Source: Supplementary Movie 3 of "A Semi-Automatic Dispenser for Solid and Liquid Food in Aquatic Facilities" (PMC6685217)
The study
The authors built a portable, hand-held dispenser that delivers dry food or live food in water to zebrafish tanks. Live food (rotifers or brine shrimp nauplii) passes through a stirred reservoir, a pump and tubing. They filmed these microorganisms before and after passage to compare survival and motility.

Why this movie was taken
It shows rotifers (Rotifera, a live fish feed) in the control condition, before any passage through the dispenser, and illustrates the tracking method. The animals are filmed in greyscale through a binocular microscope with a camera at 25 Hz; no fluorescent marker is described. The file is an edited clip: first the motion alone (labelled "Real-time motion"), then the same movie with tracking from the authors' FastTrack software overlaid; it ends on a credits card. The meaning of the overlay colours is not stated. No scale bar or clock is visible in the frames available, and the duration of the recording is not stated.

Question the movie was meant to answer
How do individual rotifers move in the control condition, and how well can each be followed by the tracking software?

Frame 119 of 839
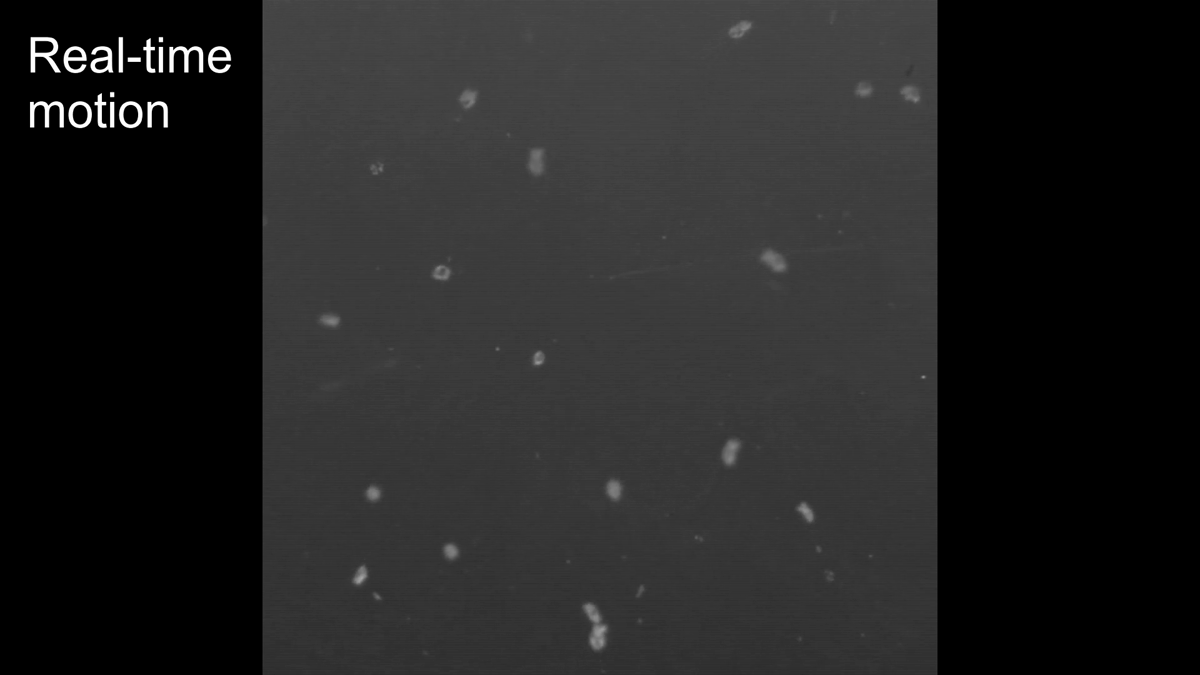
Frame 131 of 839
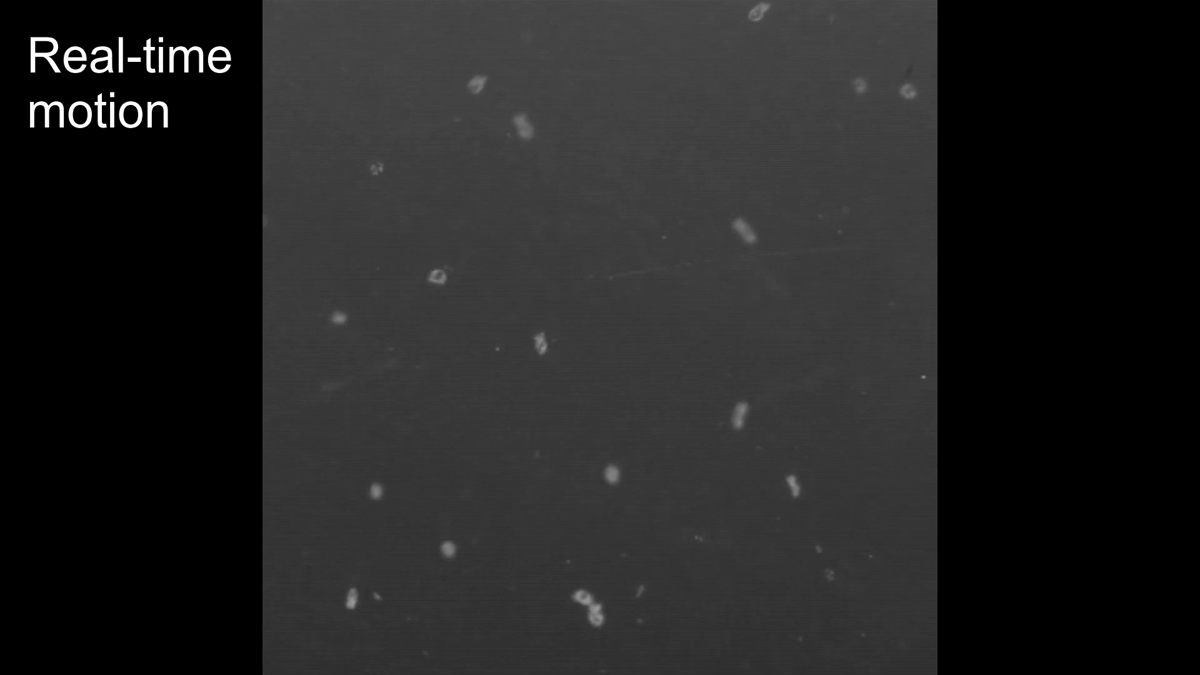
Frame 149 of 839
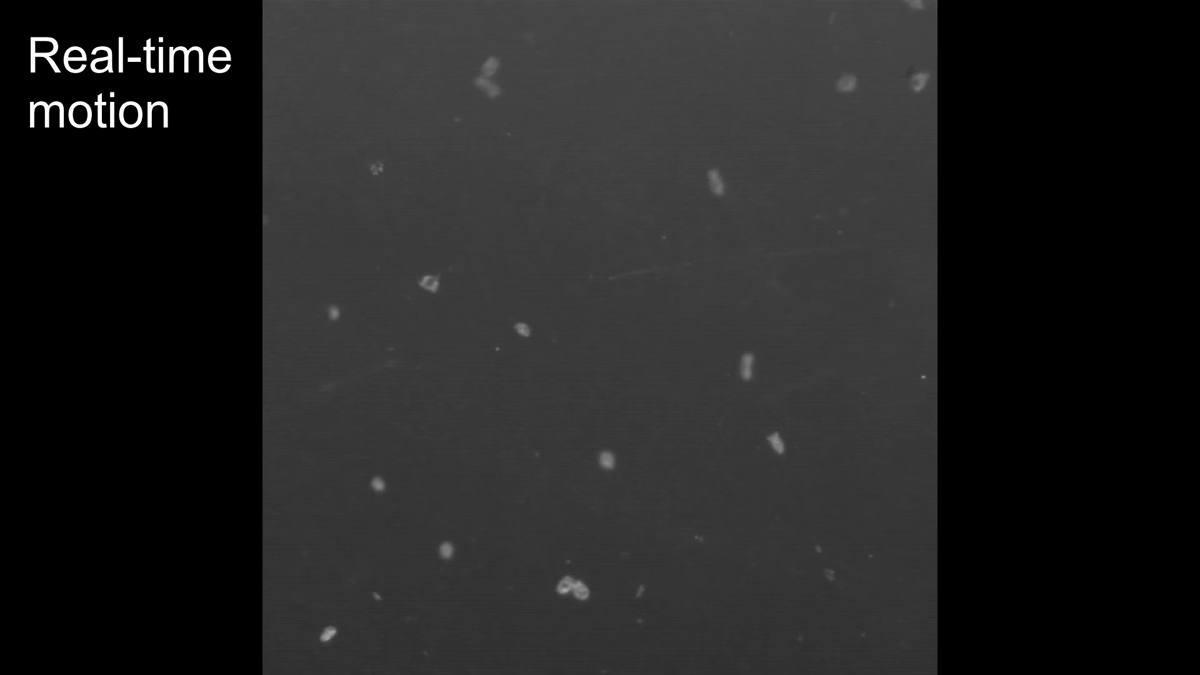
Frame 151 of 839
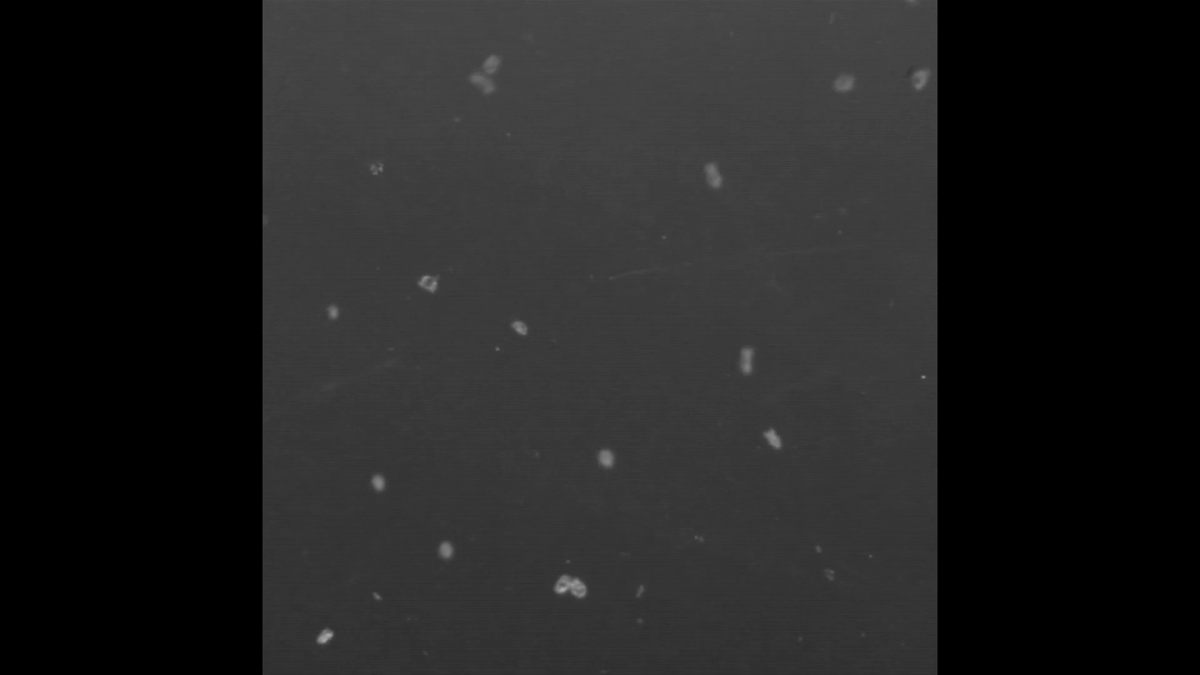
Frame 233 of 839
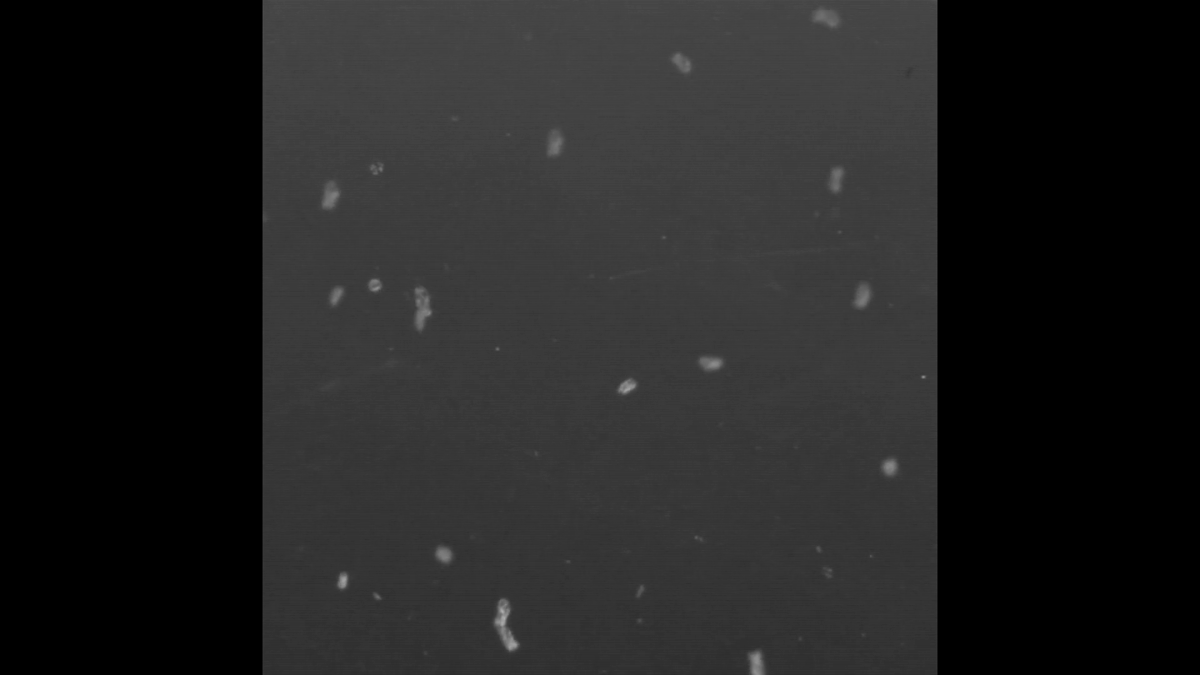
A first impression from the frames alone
Two rotifers swim as a hinged pair for about eight seconds. Seen: two similar bodies stay in contact while the line between them rotates and changes from side by side to end to end, bent, then folded. Chance overlap at two depths should not survive so many changes of heading. Established: rotifers have adhesive foot glands, mating contact occurs, and short-lived swimming chains have been described in another rotifer, Brachionus calyciflorus [PMC8376037]. Inference: a flexible local link, probably at the foot, with two coronas pulling in different directions. The background does not mention such links, and they would lower apparent motility in a control sample.

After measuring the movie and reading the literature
Two rotifers swim joined in single file
In one movie, two similar-sized rotifers stay joined at a flexible point for about eight seconds and swim most of a circle in single file, and a second pair forms in view and moves a nearly stationary animal; what holds them together is untested.

Not tested: what holds the animals together, their sex and species, and which end of the rear animal is at the joint.

The pair itself is real. Two similar-sized rotifers enter at the lower edge already touching and stay joined until about frame 295, roughly 200 frames or eight seconds at 25 Hz. They are equally sharp, the neck never reaches background in 31 of 31 profiles, and the joint sits near one end of each body except when the pair is folded or foreshortened, while the angle varies from a tight fold to nearly straight. Chance overlap does not do this: 17 of 19 other paired merges in the movie last 18 frames or less, and the longest is two animals crossing.

The proposed mechanics fit less well. If two animals joined foot to foot pulled equally apart, the pair should drift along the bisector of their headings. Instead it travels along its own axis: A leads and B moves toward the joint in 78 of 78 sampled frames. B lies a median 4 px from A's earlier path, and the pair draws a circle of radius 43 px over 325 degrees. A's joint end is its foot end, since A later swims away from it with a faint foot trailing there.

That B's front is at the joint is inferred from its direction of travel and a flared, brighter end. Its width profile does not show it, B turns end-on before release, and a stronger A dragging B backward would look similar. I put head-to-foot order at about 70%.

The first reader's point about motility keeps some support. Median speeds of both pairs (1.34 and 1.18 px/frame) are below the single-track median of 1.91, although inside its range. Pair 1 exceeds both partners' later solo speeds only at 209-265, 29 of 78 sampled frames, and nearly stalls at 173-207.

A second case forms in view. A body that drifted 17 px in 210 frames is met head-on by a swimmer at frame 289; both move 127 px in 108 frames, and the body nearly stops again after separation. This shows mechanical coupling; pushing without adhesion is not excluded.

No other rotifer movie exists for this paper. The text read, Fig. 3 and the searched supplement mention no pairs. The kind of behaviour is known: daisy chains of two to six B. calyciflorus, with dimers lasting 3-481 s. Mating is less likely, as Brachionus males circle around the female and these partners match in size. This is a modest new case from one recording.

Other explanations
1. Chance overlap at two depths: ~2%. Against: ~200 frames of contact with shared turns and equal focus. Of 19 other automatically paired merges, 17 last 18 frames or less, one 28, one 44; the 44-frame one is two animals crossing. The pairing is approximate: the longest entry (196) joins unrelated places and is discarded.
2. Foot-to-foot link with coronas pulling apart (first reader): ~25%. Against: velocity is not along the bisector of the outward headings (median cosine -0.18) and speed does not follow their sum (r = 0.01); late speed is high. For: the stall at 173-207 when nearly straight; below-average median speed; B's ends not resolved. An unequal pull, A dragging B backward, is not excluded.
3. Male-female mating: ~5%. Brachionus males circle tightly around the female in corona-penis contact; here sizes match and the contact stays near body ends. Sex not determined; small males are established knowledge.
4. Following in a wake without a link: ~3%. Against: unbroken neck and bending joint.
5. Overlay or codec artefact: unlikely; these frames carry no overlay and frame-difference spikes are single frames.
6. Pair 2 only: pushing without adhesion, ~30%.

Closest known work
Nearest, opened: PMC8376037. Brachionus calyciflorus at high density forms 'daisy chain-like' linear aggregations of 2-6, mostly 2-3; dimers last 3-481 s and chains often move quickly in one direction. Same: an in-line moving pair lasting seconds. Different: that text gives no joint geometry, paths, speeds or animal-by-animal formation and release. Its authors had not seen chains in nine other Brachionus species (B. plicatilis is not in the list). Its figures and movie were not seen. Left as new: the mechanics of one pair, and one pair forming in view, in an unidentified feed rotifer, which might itself be B. calyciflorus.
PMC2746195 (passages opened): male circling; different geometry.
PMC7904165 (FastTrack, abstract only): tracking method.
Searches in checks found nothing closer in open-access titles and abstracts.

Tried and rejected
Bisector test for opposed pulling: failed. Width profiles for head versus foot: asymmetry of 26 single tracks is small and mixed (-0.03 to +0.10), so B stays unresolved. Third long body from ~479: rod to compact spot end-on at 657; one animal or a pair, unresolved, not counted. Contact at 387-431: overlap and parting, counted as a pass. Whether the third animal breaks pair 1: gap and arrival fall within a few frames, undecided. The 196-frame entry of a check: mispaired, discarded. An added-thrust claim was dropped because only 29 of 78 frames fit.

